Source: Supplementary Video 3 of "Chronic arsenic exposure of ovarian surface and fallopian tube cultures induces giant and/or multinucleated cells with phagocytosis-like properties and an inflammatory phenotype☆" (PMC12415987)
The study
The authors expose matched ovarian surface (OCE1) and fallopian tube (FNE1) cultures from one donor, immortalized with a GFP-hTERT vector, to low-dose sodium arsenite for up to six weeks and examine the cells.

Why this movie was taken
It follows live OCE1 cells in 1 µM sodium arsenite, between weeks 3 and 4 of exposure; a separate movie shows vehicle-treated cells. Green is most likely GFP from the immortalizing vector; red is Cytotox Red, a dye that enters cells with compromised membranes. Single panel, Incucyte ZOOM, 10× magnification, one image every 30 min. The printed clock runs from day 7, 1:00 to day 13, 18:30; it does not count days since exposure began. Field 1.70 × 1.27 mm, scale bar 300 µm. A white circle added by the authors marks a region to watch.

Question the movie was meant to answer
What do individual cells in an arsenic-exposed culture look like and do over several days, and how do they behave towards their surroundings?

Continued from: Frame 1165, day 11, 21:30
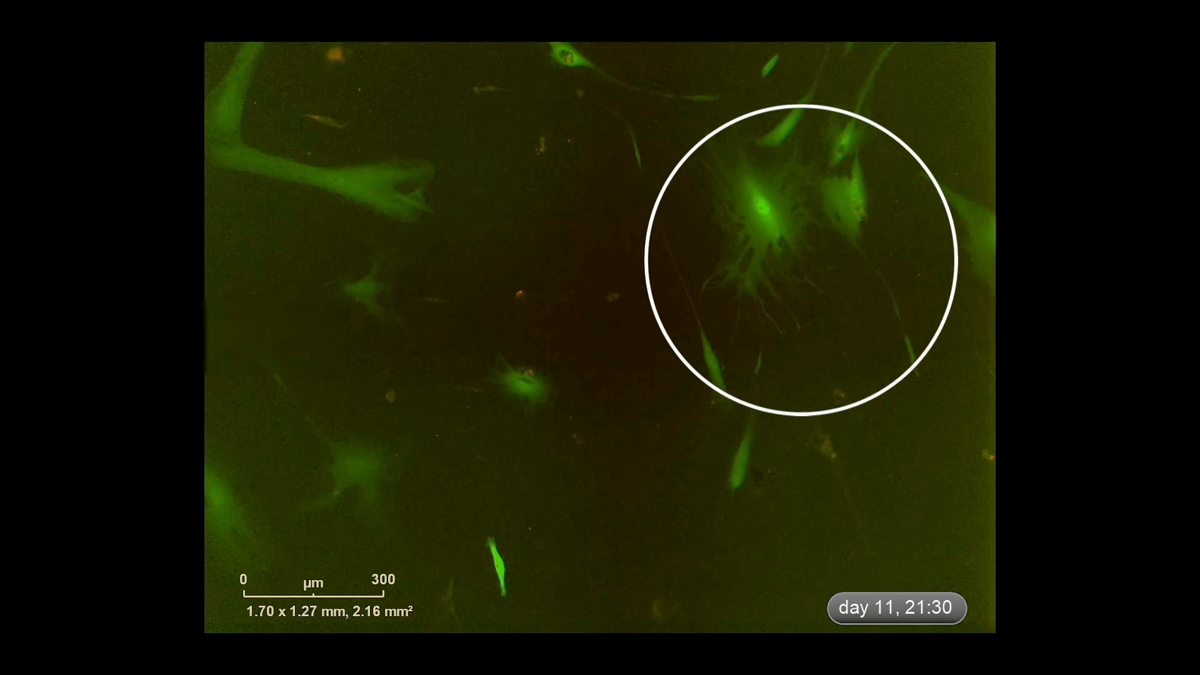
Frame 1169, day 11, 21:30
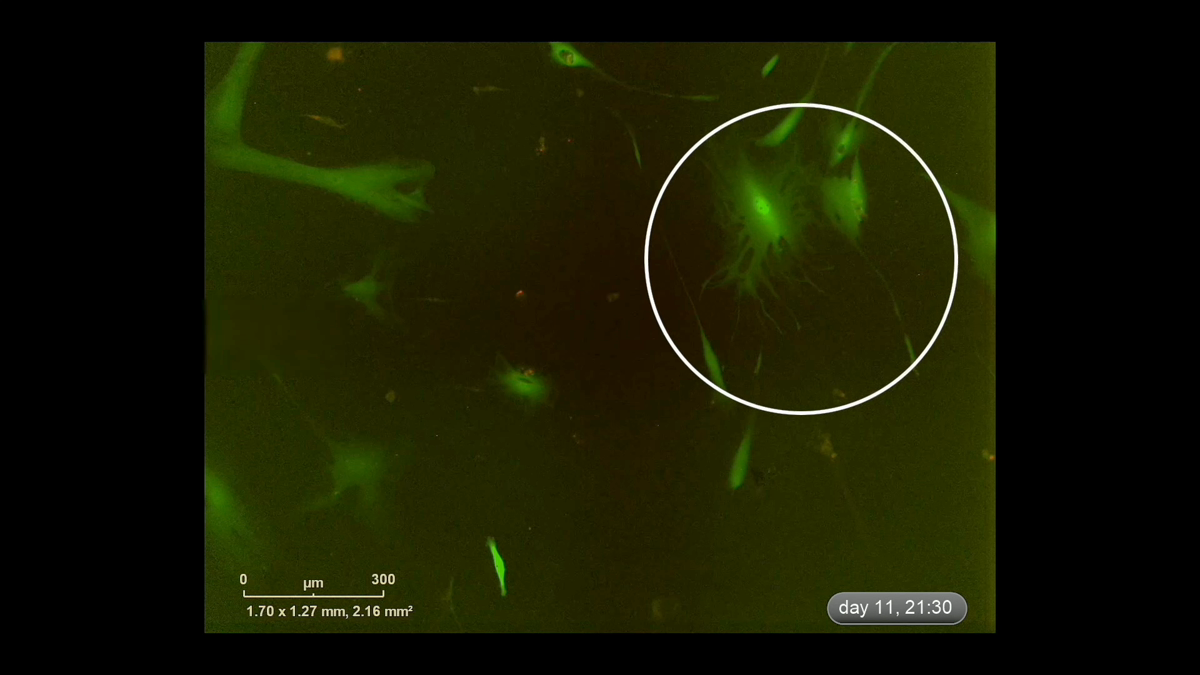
The clock still reads day 11, 21:30 and every cell keeps its outline, so this is the same moment held on screen. It therefore says nothing about whether these cells have paused, arrested or lost motility.

The held view does show the stellate cell's state more clearly. Its brightest oval is probably the nucleus, since free GFP diffuses into nuclei, and the few small dark spots within it are most simply nucleoli, which tend to exclude GFP. They should not be counted as vacuoles. The separate dark notch at the lower edge of its body could still be a vacuole, a gap between protrusions or a pocket of debris. The nucleus shows no Cytotox Red, so the membrane still excludes the dye and the cell appears viable. Its right-hand neighbour keeps dye-positive specks along one side of its body, consistent with carried or engulfed debris rather than its own death.

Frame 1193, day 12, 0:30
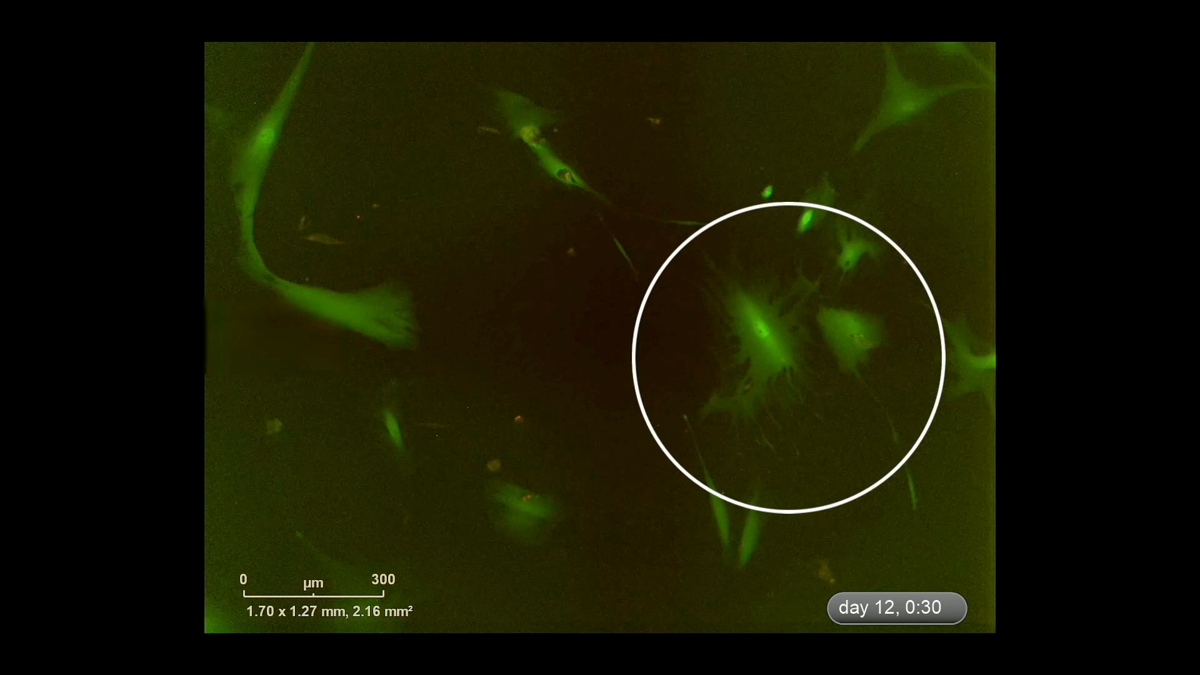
Several smaller cells are contracting while larger ones stay spread, so adhesion is being remodelled cell by cell. The whole field jumps roughly 250 µm between 21:30 and 22:30, so this shared shift is not migration. A medium change or plate handling could explain it, and might have helped trigger the contractions that follow.

The jump shows that the carrier above the circle, besides its GFP-rimmed cargo, shares a second, rounded dye-positive corpse with a thin, faint cell. This corpse lies close to where the day-7 corpse left view on day 10, so it is probably the same one with its first carrier.

The cell above the stellate cell stays elongated until 23:30, then gathers by 0:30 into a compact bright body beside a thin, faint zone. A tiny spindle nearby rounds at 0:00. Both exclude Cytotox Red; contraction, early detachment and mitotic rounding all remain possible. The debris-bearing cell beside it shortens and branches, keeping its dark pocket.

The stellate cell holds its place and broadens a lower arm into a fan. Its right-hand neighbour has withdrawn its upper tip and flattened into a triangle, while its distal swelling moves farther away on a beaded thread. Below, the two daughters of the day-9 division converge from opposite directions and lie side by side, without an evident junction.

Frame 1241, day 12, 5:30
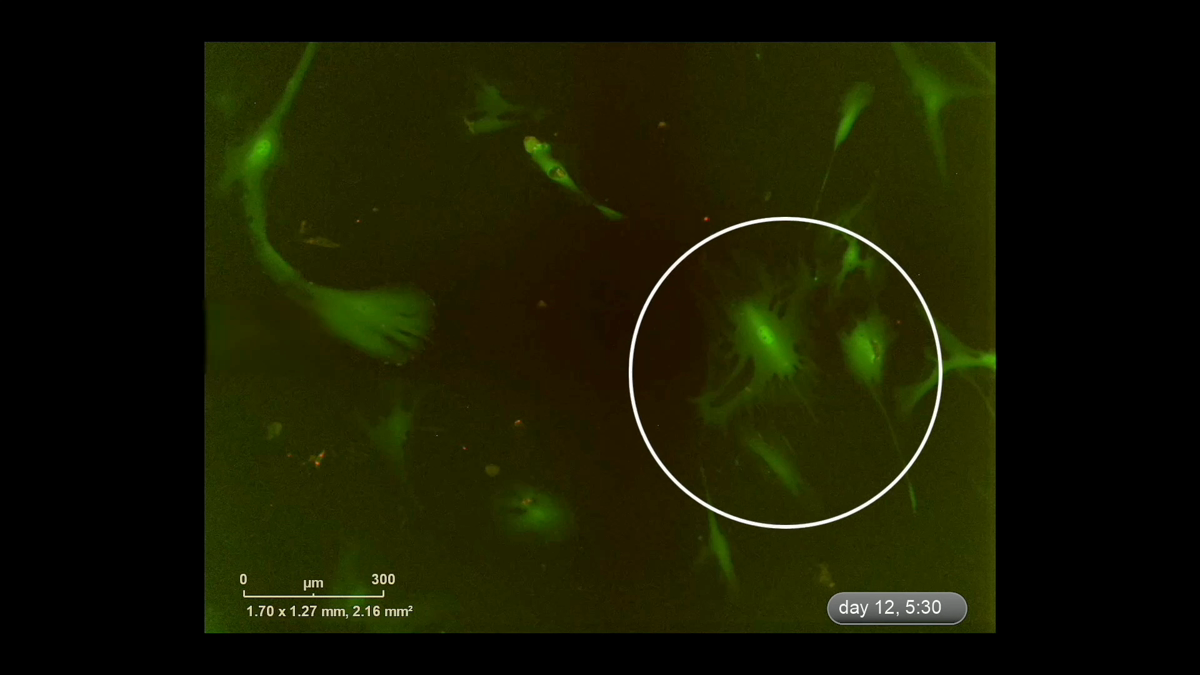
These cells are recovering from the contraction of the previous interval: spreading and polarity return without visible division. The bright cell above the stellate cell re-elongates by 2:30 and crawls about 250 µm away, stretching a thin tail by 5:30, so its rounding was repolarization rather than mitosis or detachment. The tiny rounded spindle disappears by 1:30, fate unclear.

The paired daughters below part. One moves up beneath the stellate cell, briefly broadens at 3:00, then re-elongates at a new angle, showing no stable adhesion even to its sister.

The stellate cell holds its place while the notch at its lower edge opens into a long gap behind its fan, so that notch was a gap between protrusions, not a vacuole. Its neighbour condenses around its dye-positive specks, still tethered to the now-stationary swelling.

Above the circle, the faint cell withdraws between 3:30 and 5:30 and the shared corpse stays at the carrier's end, so a corpse can pass from one cell to another. It hangs outside the body, while the GFP-rimmed cargo stays within. Dye-positive debris arriving at lower left by 1:30 shifts before settling, so it drifted in rather than marking a local death.

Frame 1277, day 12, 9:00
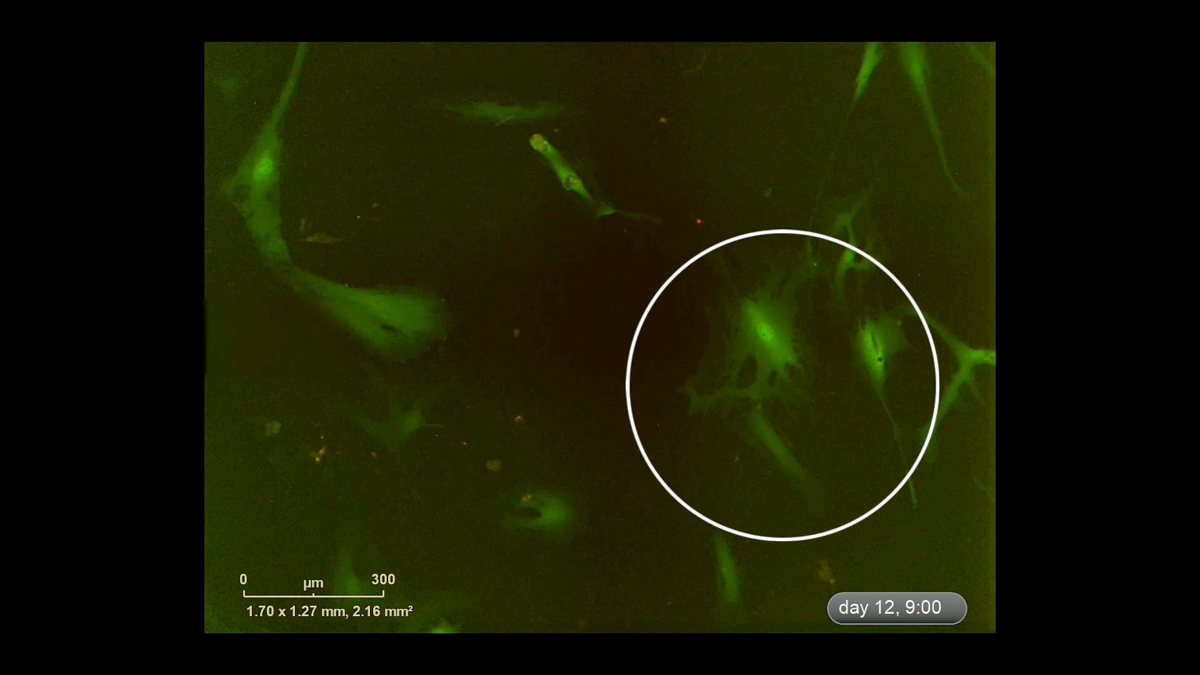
The cells are now crawling and reshaping, and two of them are enlarging GFP-excluding spaces, so trafficking and motility both persist. The stellate cell's right-hand neighbour lengthens the dark slit along its dye-positive specks. From about 8:00 a round dark spot persists at the slit's lower end. This is probably a vacuole or phagosome, perhaps holding debris, though a thin spot is possible. The cell stays tethered to its distal swelling and spreads a faint lamella away from the stellate cell. At lower left, the dark space beside another cell's dye-positive debris also grows.

The stellate cell stays put while its fan extends outward and its gap widens into an oval. The spindle cell below elongates until its upper tip meets the fan, with no evident junction.

The large cell at left fills most of the gaps in its fan as its nucleus moves about 40 µm toward it, typical of lamella-led migration. The faint cell above the carrier changes from branched to a long spindle. No division or new death is evident.

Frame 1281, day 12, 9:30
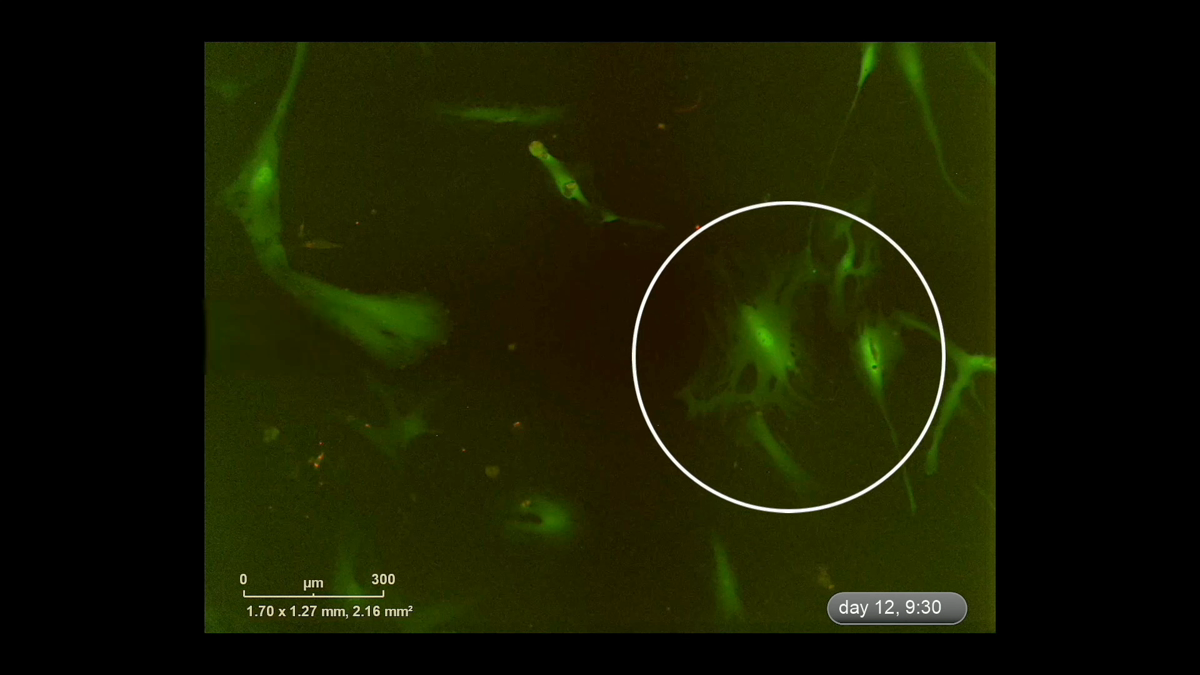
The cells hold their positions and contacts over this half hour, so there is little net migration, division or death to report. Unrelated cells move together by about 10 µm, which is a field shift rather than crawling.

The right-hand neighbour keeps its GFP-excluding slit and the round dark spot at its lower end. The spot's sharp outline and stable place inside the cell favour a vacuole or phagosome over a passing thin patch, although its contents remain unknown. The stellate cell keeps its open gap and its contact, or near-contact, with the spindle cell below. The dark spots stay within its bright nuclear oval, supporting the nucleolus reading.

The clearest remodelling is in the branched cell at the right margin: its lower arm becomes more distinct and ends in a blunt tip, while its upper arm is also better defined and points toward the right-hand neighbour. These arms are probably thickening or extending slightly, but a focus change could contribute, and no junction is evident.

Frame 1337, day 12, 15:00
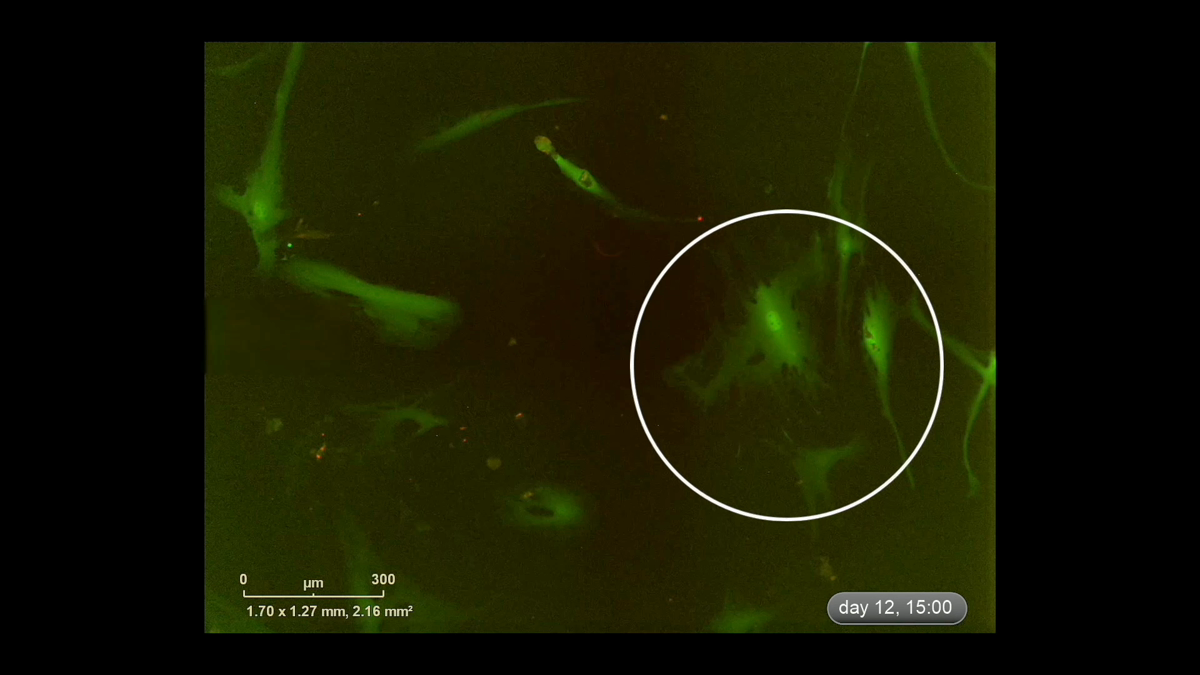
The cells are breaking contacts and re-aiming, so migration continues without visible division or new Cytotox Red uptake. The spindle cell below the stellate cell narrows and withdraws the tip near the fan by 10:30, swings nearly sideways, then broadens into a three-armed shape and ends about 100 µm away. This fits contact-inhibited locomotion, though spontaneous repolarization is possible. The stellate cell stays put and partly fills the gaps behind its fan, probably by spreading lamella between its arms.

The right-hand neighbour's slit and round spot hold until about 13:00, then give way to several smaller dark spots as its body lengthens and its tail thickens. Vacuole fission or reshaping around debris could explain this; digestion is unproven.

In the large cell at left, the nucleus moves roughly 90 µm toward the fan while the neck between them thins almost to nothing. The fan, with no obvious nucleus, may be separating as a cytoplasmic fragment, although a second, overlapping cell is possible. The carrier keeps its corpse and GFP-rimmed pocket.

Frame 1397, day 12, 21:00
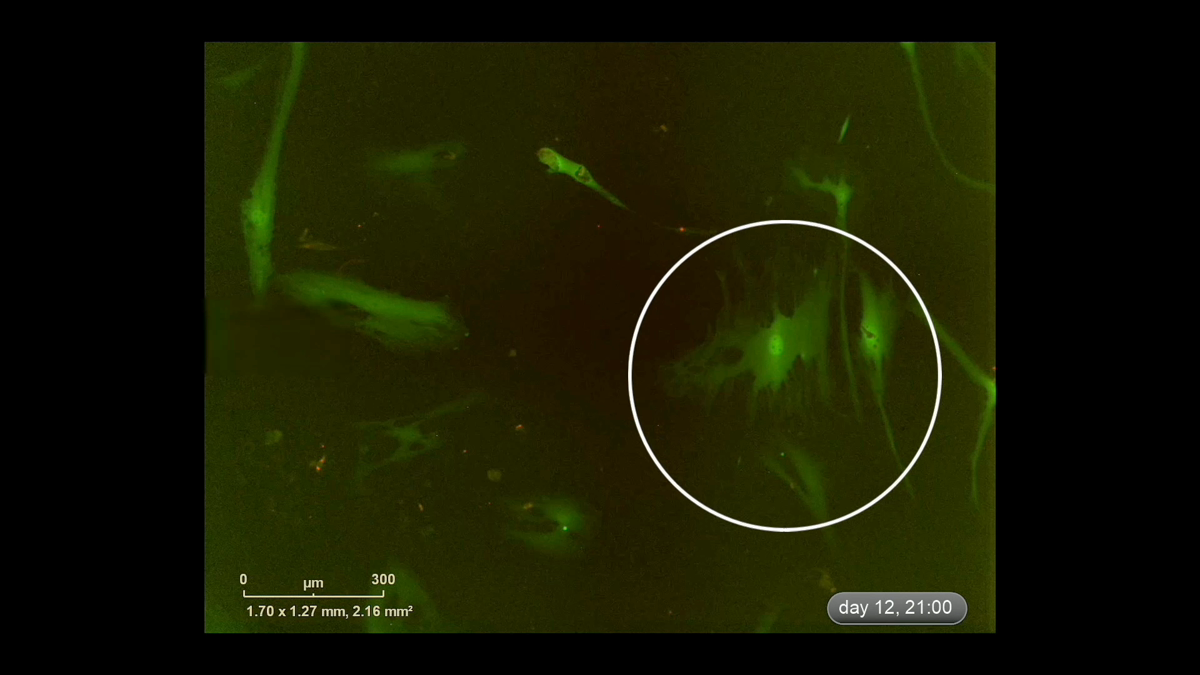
These cells keep moving by stretching and releasing old attachments, again without a visible division or new Cytotox Red uptake. The cell above the stellate cell loses its long upper process and spreads a T-shaped front as its body moves about 130 µm away. A slender lower process extends between the stellate cell and its right-hand neighbour, mostly by 18:00. A small GFP-positive spindle near the upper tip stands apart by 21:00, probably a sealed fragment of the broken process, though a tiny separate cell is possible.

The stellate cell shifts its nucleus about 30 µm downward, broadens a lamella toward the neighbour and reopens the oval gap behind its fan. The neighbour's dark slit persists beside two round spots that could be nucleoli, weakening my vacuole-fission reading.

The carrier releases its tail from a dye-positive speck and shortens, drawing its other corpse against its body. At lower left, the debris-side dark space opens outward, favouring an indentation over a closed phagosome.

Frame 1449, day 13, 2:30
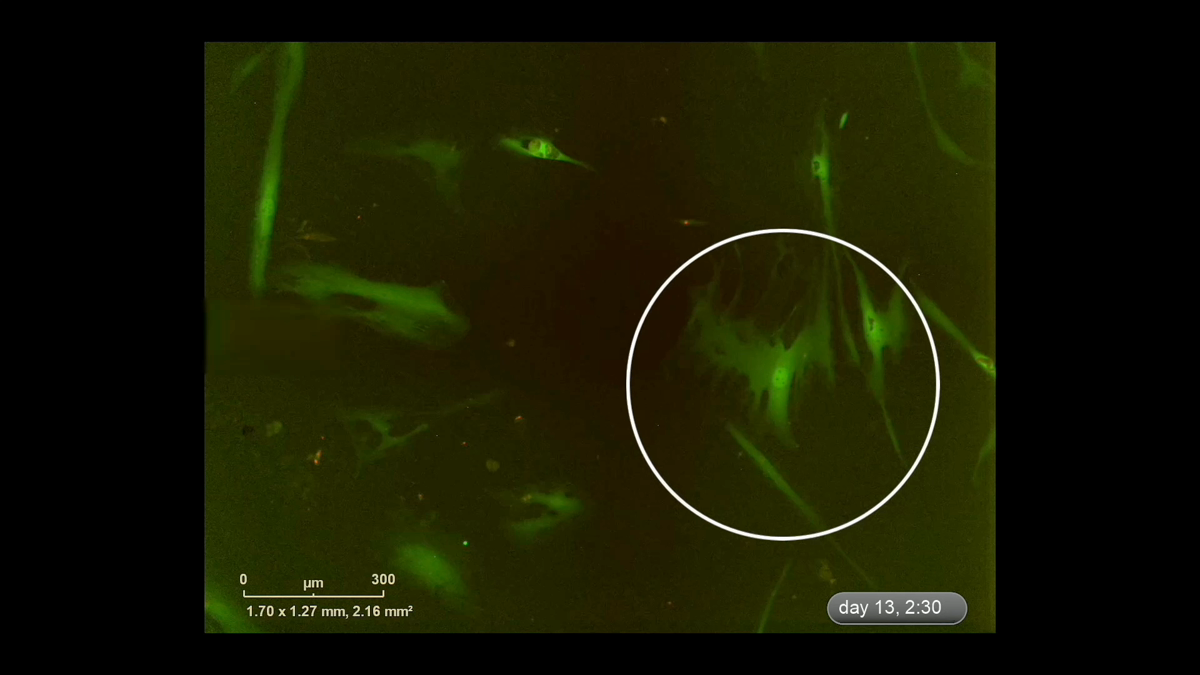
The stellate cell is moving its centre into one dominant arm, so weeks of arsenite have not fixed its polarity. Its lower protrusions give way to a thick arm, then the nucleus follows, mostly after 0:30 and about 80 µm relative to stationary debris. The old upper margin becomes concave with trailing threads, and the gap behind the side fan closes by 1:30. Actin-driven protrusion and rear contraction probably act together.

The carrier takes in its second corpse. Drawn against the body earlier, the corpse sits beside the first cargo by about 23:30, each outlined by GFP, as cytoplasm spreading around it would produce. This is strong evidence for engulfment, although a closed phagosome cannot be proved at this resolution. The carrier then retracts its tail and extends a new process opposite.

The right-hand neighbour stretches its upper process and spreads a side lamella, its dark inclusions persisting. The spindle cell below merges its forked front into one slender axis, with no clear contact.

The cell above folds its T-shaped front into a spindle. A GFP-rimmed dark space forms as the side arm withdraws, so it may be a fold or a vacuole. No division or new Cytotox Red uptake is evident.

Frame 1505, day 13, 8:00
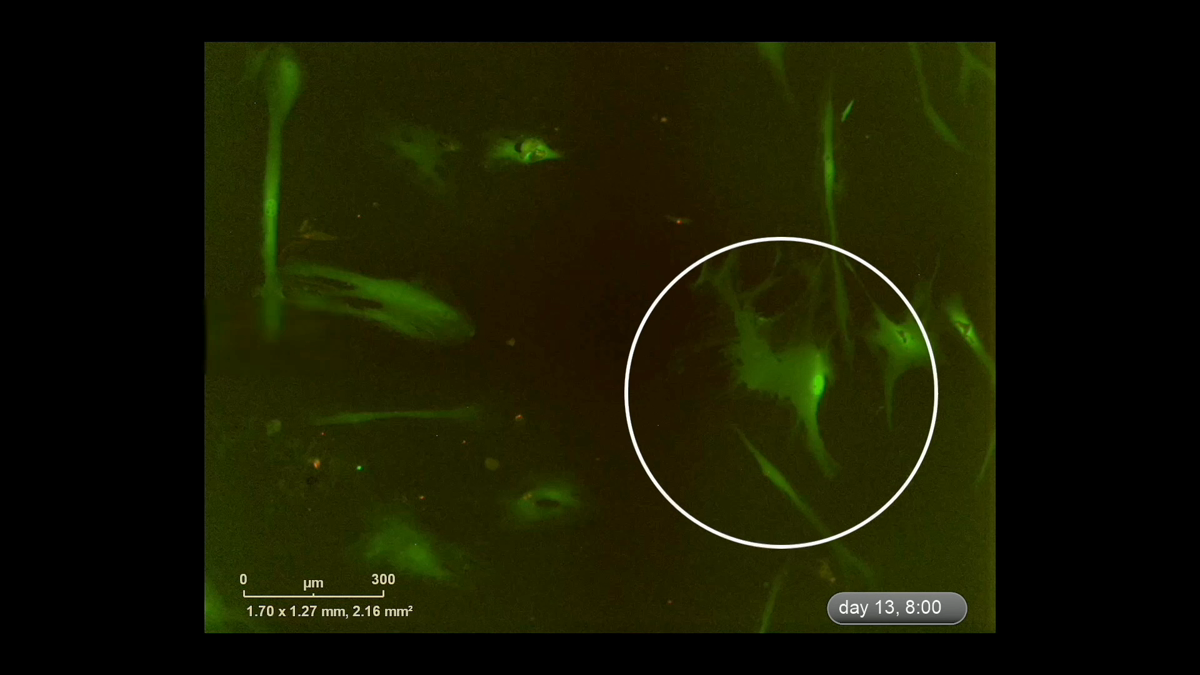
The stellate cell is turning from its downward course toward its right-hand neighbour, so its polarity is still being revised. The lamella on that side withdraws, mostly between 4:00 and 6:00, while the nucleus slides about 80 µm to that same margin and narrows. The left lamella contracts and the lower arm lengthens, with the trailing threads still anchored. Actomyosin pulling and lateral squeezing of the nucleus probably contribute; the brighter GFP there fits thicker cytoplasm.

The neighbour moves away by a similar distance, shortening its lower tail and thinning its upper process, while the right-margin cell draws in its leading arm as its body advances. They approach without an evident junction, and both keep their dark inclusions.

The cell above stretches into a spindle and its dark space disappears, favouring a fold over a vacuole. At lower left, the debris-bearing cell closes its open indentation into a ring, probably as its arms meet, while the branched cell becomes a spindle. The carrier withdraws its new process, keeping its corpses. No division or new Cytotox Red uptake is evident.

